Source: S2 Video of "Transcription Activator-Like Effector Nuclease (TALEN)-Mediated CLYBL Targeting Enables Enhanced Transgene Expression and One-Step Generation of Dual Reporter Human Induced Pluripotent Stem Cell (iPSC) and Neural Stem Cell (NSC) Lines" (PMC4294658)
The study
The authors use TALENs to insert reporter genes at two chosen genomic sites, AAVS1 (in PPP1R12C, chromosome 19) and CLYBL (chromosome 13), in human induced pluripotent stem cells (iPSCs) and neural stem cells. They then examine reporter expression and the behaviour of the cells, before and after differentiation.

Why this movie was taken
It shows cells after directed differentiation of one iPSC clone (NCRM5-AS1Tom-C13GFP clone 1) towards cardiomyocytes in vitro. The clone carries CAG promoter-driven tdTomato at AAVS1 and CAG-driven copGFP at CLYBL. This movie shows the copGFP channel only (green); a companion movie shows tdTomato. copGFP is a constitutive reporter of transgene expression, not a calcium or voltage sensor. Single panel, 250 frames. The microscope used for the movie, frame interval, playback speed, scale and day of differentiation are not given, and no clock or scale bar is visible in the first and last frames.

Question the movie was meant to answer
Do the differentiated cells show copGFP signal, and does the culture show any movement over time, and if so where and in what pattern?

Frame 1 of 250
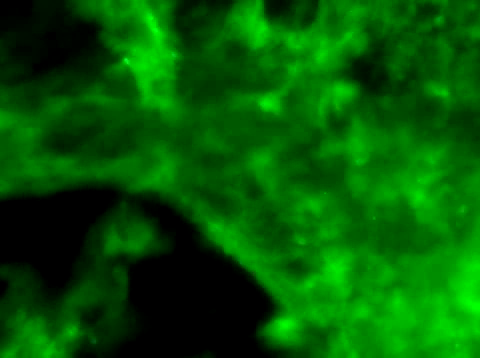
The culture is a multilayered sheet derived from one human iPSC clone and driven towards cardiomyocytes. Every cell should carry copGFP at CLYBL under the CAG promoter, so signal reports that this site still permits transcription after differentiation. It does not identify cardiomyocytes, because CAG is active in most cell types and such cultures usually also hold stromal and other non-cardiac cells.

copGFP is expressed across nearly all the tissue here. The brighter clumps and strands probably reflect thicker, piled-up cells as much as stronger expression per cell, since out-of-focus light adds up through the depth. A broad band of tissue borders a cell-free gap along a smooth, concave edge, as expected of a cohesive sheet under tension, and a dimmer, looser lobe lies across the gap. The few sharp bright specks may be debris or rounded, dying cells.

In working cardiomyocytes, an action potential admits calcium, which triggers more release from the sarcoplasmic reticulum; actin and myosin then shorten the sarcomeres, and gap junctions spread the excitation. Because copGFP senses neither calcium nor voltage, contraction would appear as tissue displacement, most readably at the free edge. One frame cannot show whether this tissue is relaxed, shortened or not beating at all.

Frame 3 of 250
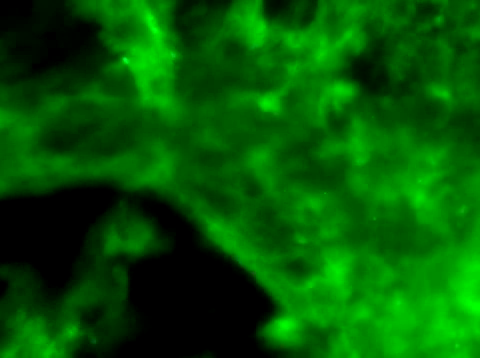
The band of tissue along the gap has probably begun a small shortening. Frame 2 is nearly identical to the first, and by frame 3 the crest of the concave edge has drawn back obliquely into the tissue and along the band, carrying the thicker patch just behind it. The deeper sheet on the far side shifts less, about a third as far, and in the opposite sense away from the band, while the loose lobe across the gap holds still. Tissue between band and sheet is therefore being drawn apart, which is local deformation rather than stage drift or migration of the whole culture.

A plausible cause is cardiomyocytes shortening their sarcomeres and pulling passive neighbours through cell junctions and matrix; the opposed shifts may mean that more than one patch is pulling. The free edge would yield readily because nothing anchors it from the gap side. However, the shift is slight, and without a frame interval or a return stroke it cannot yet be called a beat; slow tension change or a small focus shift remains possible. Overall copGFP signal is essentially unchanged, as expected of a stable constitutive reporter.

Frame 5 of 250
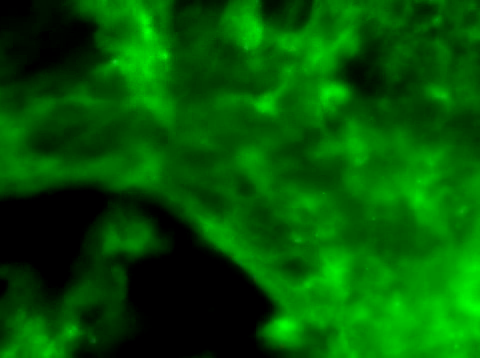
The band of tissue above the gap is being pulled along its own length, away from the bulk of the sheet, consistent with an active shortening stroke. By frame 5 the patch near the free edge and the far end of the band have both moved about 3% of the field's width, as one piece, while the thick strand moves in the same direction only about half as far. Displacement shrinks through the neighbouring clumps to a few tenths of that or less. The deeper sheet still moves slightly, but it turns across the line of the pull and away from the band. The loose lobe barely moves, which rules out stage drift.

This gradient implies that tissue between the moving band and the slower sheet is being stretched, by roughly 5% in area. The band itself hardly shortens in view, so the contracting cells probably lie farther along it, beyond the field, with junctions and matrix transmitting their pull. The strand distorts because its outer margin travels farther than its inner margin and lower tip. Its outer edge speck dims, probably by moving in depth rather than by losing copGFP.

The first small retraction into the tissue has turned into a larger stroke along the edge. No return stroke has appeared, so a rhythmic beat remains unproven.

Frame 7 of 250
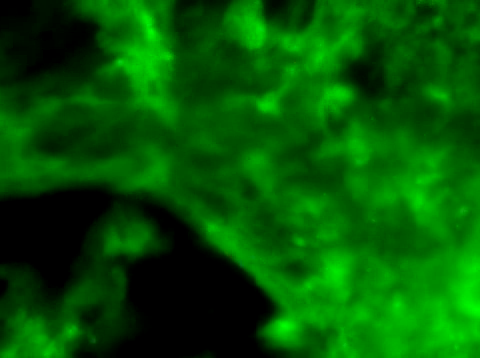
The band of tissue above the gap has reversed and is swinging back toward the bulk of the sheet, the return stroke missing until now. It holds at full displacement through frame 6, but the culture is not idle: in that same step the deeper sheet lurches to its own furthest point, moving across the band's line of pull by nearly a third of the band's stroke in its lower part. By frame 7 the patch near the free edge has recovered about half its travel, and the strand and clumps move back with it, while the deeper sheet only now gives way. The loose lobe barely moves.

A stop followed by reversal fits cardiomyocytes ending a contraction: as calcium is pumped back into the sarcoplasmic reticulum, cross-bridges detach and the stretched cells and matrix recoil. This makes slow tension change or migration less likely. Because the sheet peaks later than the band, the pause is a real turnaround, and a second, slightly later group of cells may be pulling on the sheet; a passive, delayed response could look the same. The far end of the band has recovered less than the patch by frame 7, so it may lie nearer the cells holding tension. One out-and-back movement is not yet a rhythm. copGFP signal stays broadly steady, and the change in the strand's specks probably reflects motion or depth.

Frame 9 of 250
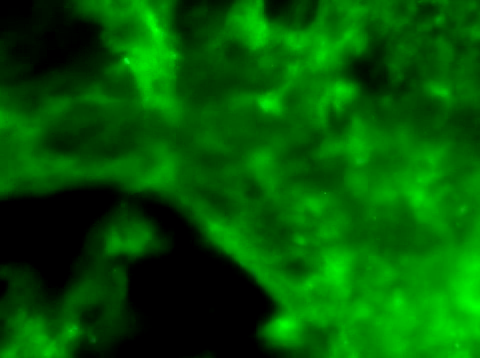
The band of tissue is finishing its return toward the bulk of the sheet, and the recoil is slowing. The strand, the patch near the free edge and the far end of the band make most of their move by frame 8, with less than a tenth of the stroke left, then barely advance by frame 9. Such a decelerating return fits cardiomyocytes losing active tension while stretched cells and matrix pull the band back, with the stored elastic force running down against tissue drag.

The far end of the band settles in step with the strand, since each keeps nearly the same fraction of its stroke at frame 8; the far end covers more ground only because its whole stroke is larger. The deeper sheet has also come back to its starting place, so the two parts that moved in different directions end the cycle together. The loose lobe stays nearly put.

The strand's outer edge speck has sharpened again, supporting a return to its earlier depth rather than any change in copGFP expression. A second stroke is still needed to show rhythm.

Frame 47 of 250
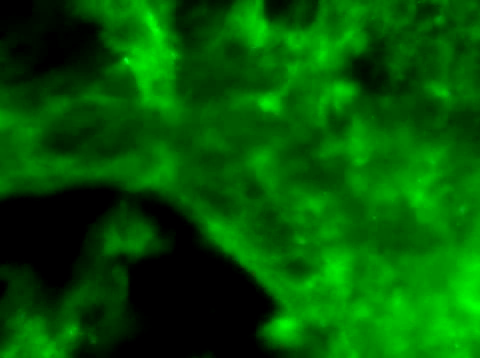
The tissue band is contracting rhythmically: since frame 9 it has made five complete out-and-back strokes, one about every 7.5 frames, and by frame 47 it has regained essentially the resting position it held at frame 9. In the latest beat it sits nearly still through frames 39 and 40, moves away from the bulk sheet from frame 41, reaches its furthest point around frame 43, then springs back by frame 46. The deeper sheet moves across that pull and peaks nearly a frame later, around frame 44. The strand's two edge specks change sharpness in opposite senses near the peak, so the strand probably tilts as it is pulled.

A quiet rest on the sheet side with a brief excursion away favours the outward stroke as the active one. The likely driver is spontaneously firing cardiomyocytes; iPSC-derived ones often pace themselves. The sheet's later peak could mean delayed activation of a second contracting region or a passive, viscous lag.

Returning without visible net displacement implies elastic recoil rather than migration or tearing. copGFP remains nearly steady, so the labelled tissue stays bright through beating. The beats are evenly spaced in frames, but no rate in seconds can be given without timing.

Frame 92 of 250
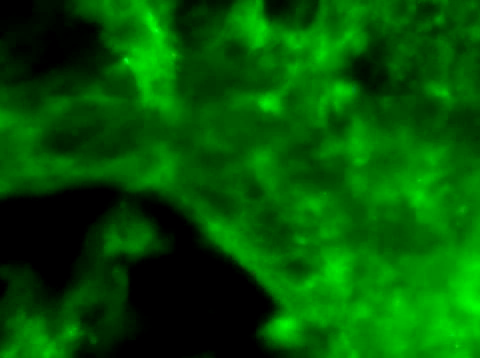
The tissue band is still beating with much the same stroke, six times since frame 47 at the same spacing of about 7.5 frames, and has kept its resting shape, so contraction and elastic recoil have caused no visible lasting remodelling. In the latest beat it rests almost until frame 85, is pulled away from the bulk sheet to a peak near frame 88, and springs back by frame 91. The strand's edge specks again trade sharpness near the peak. The deeper sheet makes its smaller movement across the pull once more, peaking nearly a frame after the band, while the loose lobe hardly moves.

Such a repeatable path suggests that the same cardiomyocytes pull each time through stable junctions and matrix, probably from beyond the field for the band, and perhaps from a second region for the sheet. Each beat recovers fully, with no sign of fatigue or sustained contracture. Passive tissue tugged by distant beating cells would look the same, so motion does not mark which copGFP-positive cells contract.

Resting copGFP signal is about 3% below its starting level, more likely slow photobleaching than any change in expression of a long-lived reporter.

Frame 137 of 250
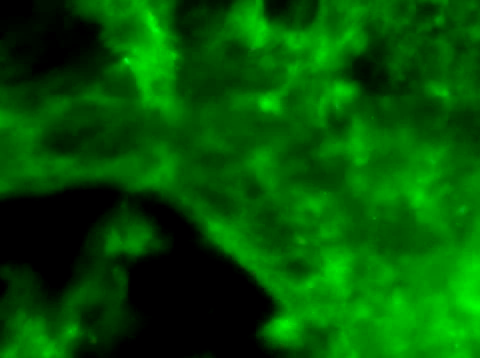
The tissue band keeps beating in the same way, and its timing is very even. Six more strokes follow one another since frame 92, each about 7.5 frames after the last, as expected if spontaneous pacing is regular. Frame counts show this evenness but give no rate in seconds. In other iPSC-derived cardiomyocytes, depolarising membrane currents and rhythmic calcium release set such pacing; neither is measured here.

In the latest beat the band moves fastest between frames 131 and 132, slows to a peak around 133, then recoils mostly by 135 and rests by 136. The deeper sheet again peaks nearly a frame after the band. This preserved time course suggests that activation, calcium removal and tissue elasticity have not changed appreciably, and that the order in which the two regions move is fixed.

The resting edge, strand and deeper sheet match frame 92, so there is no visible tearing or creeping shortening. copGFP signal stays bright but is now about 5% below its starting level, which probably reflects photobleaching.

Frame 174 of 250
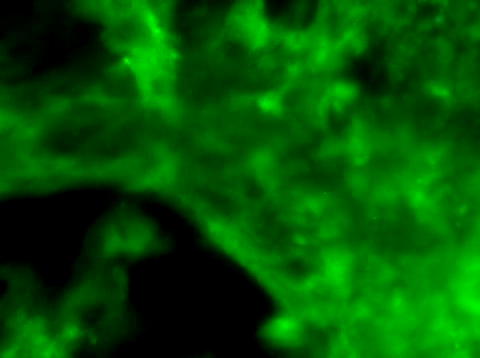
The tissue band is still beating with the same path and full recovery, so contraction, relaxation and elastic recoil look unchanged since frame 137. In this beat the band has barely moved by frame 168, is pulled away from the bulk sheet mainly over frames 169 and 170, turns around at 170 to 171, recoils fastest between 172 and 173, and is at rest by 174. The strand's edge specks again trade sharpness at the peak, repeating the tilt, and the deeper sheet again makes its smaller, later excursion across the pull.

Five strokes have passed since frame 137, still one every 7.5 frames or so, with none missed and no extra beat. Such steady pacing probably comes from spontaneously firing cardiomyocytes led by one dominant source, because competing sources would be expected to make the intervals or the stroke vary.

The resting edge matches frame 137, with no visible tearing or lasting shortening. copGFP signal continues its slow decline, about 6% since the start, consistent with photobleaching rather than with the beats.

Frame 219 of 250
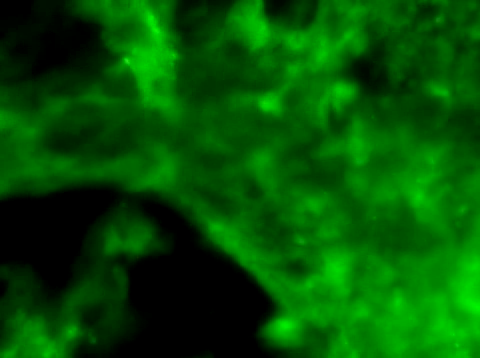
The tissue band continues to beat with the same path and full recovery, so the driving cells and the elastic tissue they pull on show no visible fatigue or remodelling since frame 174. In this beat the band has barely moved by frame 213, is pulled away from the bulk sheet over frames 214 and 215, turns around by 216, recoils fastest between 217 and 218, and is back at rest by 219. The strand's edge specks repeat their tilt, and the deeper sheet peaks after the band has reached its limit.

Six strokes fill the time since frame 174, again one every 7.5 frames. Each leaves the band at rest for only about two frames, a little under a third of the cycle, before the next pull builds slowly and then accelerates. Steady spontaneous pacing remains the likely explanation, although external pacing cannot be excluded from the movie alone.

Resting copGFP signal is about 7% below its starting level, probably from photobleaching, and the CLYBL reporter still shines clearly throughout the beating culture.

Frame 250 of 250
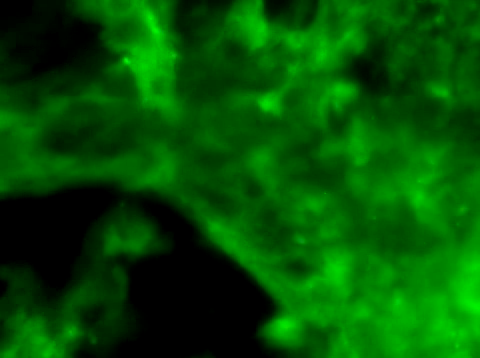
The tissue band completes four more contractions and ends the movie back at rest, so its driving cells still activate and relax with no visible fatigue, tearing or lasting shortening. In the last beat the band has barely moved by frame 243, is pulled away from the bulk sheet mainly over frames 244 and 245, turns around at 246, recoils fastest between 247 and 248, and rests by 249. The strand again tilts as its edge specks trade sharpness, and the deeper sheet follows with its smaller, later excursion.

The four strokes keep the interval of about 7.5 frames, and the band's reach is within 2% or so of the first beats. Such constancy in both timing and stroke strengthens the case for steady pacing by one dominant source.

Recoiling tissue gets only a short rest before each new pull. copGFP stays bright but ends about 8% below its starting level, probably from photobleaching during imaging. CLYBL therefore supports expression in this beating culture, although the signal alone cannot show which labelled cells are contracting cardiomyocytes.

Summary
The tissue is a cohesive sheet grown from one iPSC clone, and nearly all of it expresses copGFP. It beats from the first frames to the last: 33 strokes, the first peaking near frame 5 and the last near 246, one every 7.5 frames with none missed. In each cycle the band above the cell-free gap first draws back slightly, then is pulled along its length, away from the bulk sheet, by about 3% of the field's width. The main pull takes about two frames, the turnaround about one and the recoil about two; the band then rests for about two. The deeper sheet moves too, up to about a third as far, in a different direction, and peaks about a frame after the band. Kymograph flashes are the strand crossing a fixed line, not changes in copGFP.

The likely driver is self-paced cardiomyocytes shortening together, with junctions and matrix carrying the pull and elastic tissue restoring the shape. Resting positions in frames 1, 47, 174 and 250 nearly match and stroke size is constant, so beating leaves no visible lasting deformation or fatigue.

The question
Yes to both parts. copGFP signal is widespread throughout, so CLYBL still permits transgene expression in this differentiated culture. It declines slowly, by about 8% in all, most likely from photobleaching. In another study, fluorescent proteins expressed from safe-harbor sites also persisted through differentiation, whereas a CRISPR activator was silenced (PMC10876724). The tissue moves rhythmically: motion is strongest in the band, about half as large in the strand, smaller and differently directed in the deeper sheet, and slight in the loose lobe.

The movie answers this clearly. It only partly supports cardiomyocyte identity, since contraction implies working muscle somewhere but copGFP labels every cell type. It gives no rate in seconds and no comparison with unedited cells. The companion movie shows tdTomato across the same tissue, beating the same way; its beats are 12.3 frames apart, but without frame intervals the two rates cannot be compared.

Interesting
1. The beat interval varies by less than 1%, against a mean variation of about 3% in eight-minute recordings of other iPSC-derived clusters (PMC6773847). This suggests one dominant pacemaker group, although this movie is short and external pacing is not excluded. I am confident of the regularity, not of the cause. Timestamped imaging with calcium or voltage dye, plus ivabradine, which slowed such clusters (PMC6773847), would test it.

2. The band moves almost as one piece while tissue between it and the sheet stretches by roughly 5% in area, so the cells pulling the band probably lie farther along it, beyond the view. I am moderately sure, because out-of-plane motion could distort these estimates. Wider-field strain mapping, troponin staining and cutting the band would test it.

3. The deeper sheet peaks about a frame after the band, in every beat, and moves across its pull. This could be a second contracting region activated later, or a passive viscoelastic lag. The far end of the band also stays displaced slightly longer than the patch nearer the sheet, which fits a source beyond the field. I am sure of the order but not the cause. Faster imaging of motion and calcium together, with gap junctions blocked, would help.

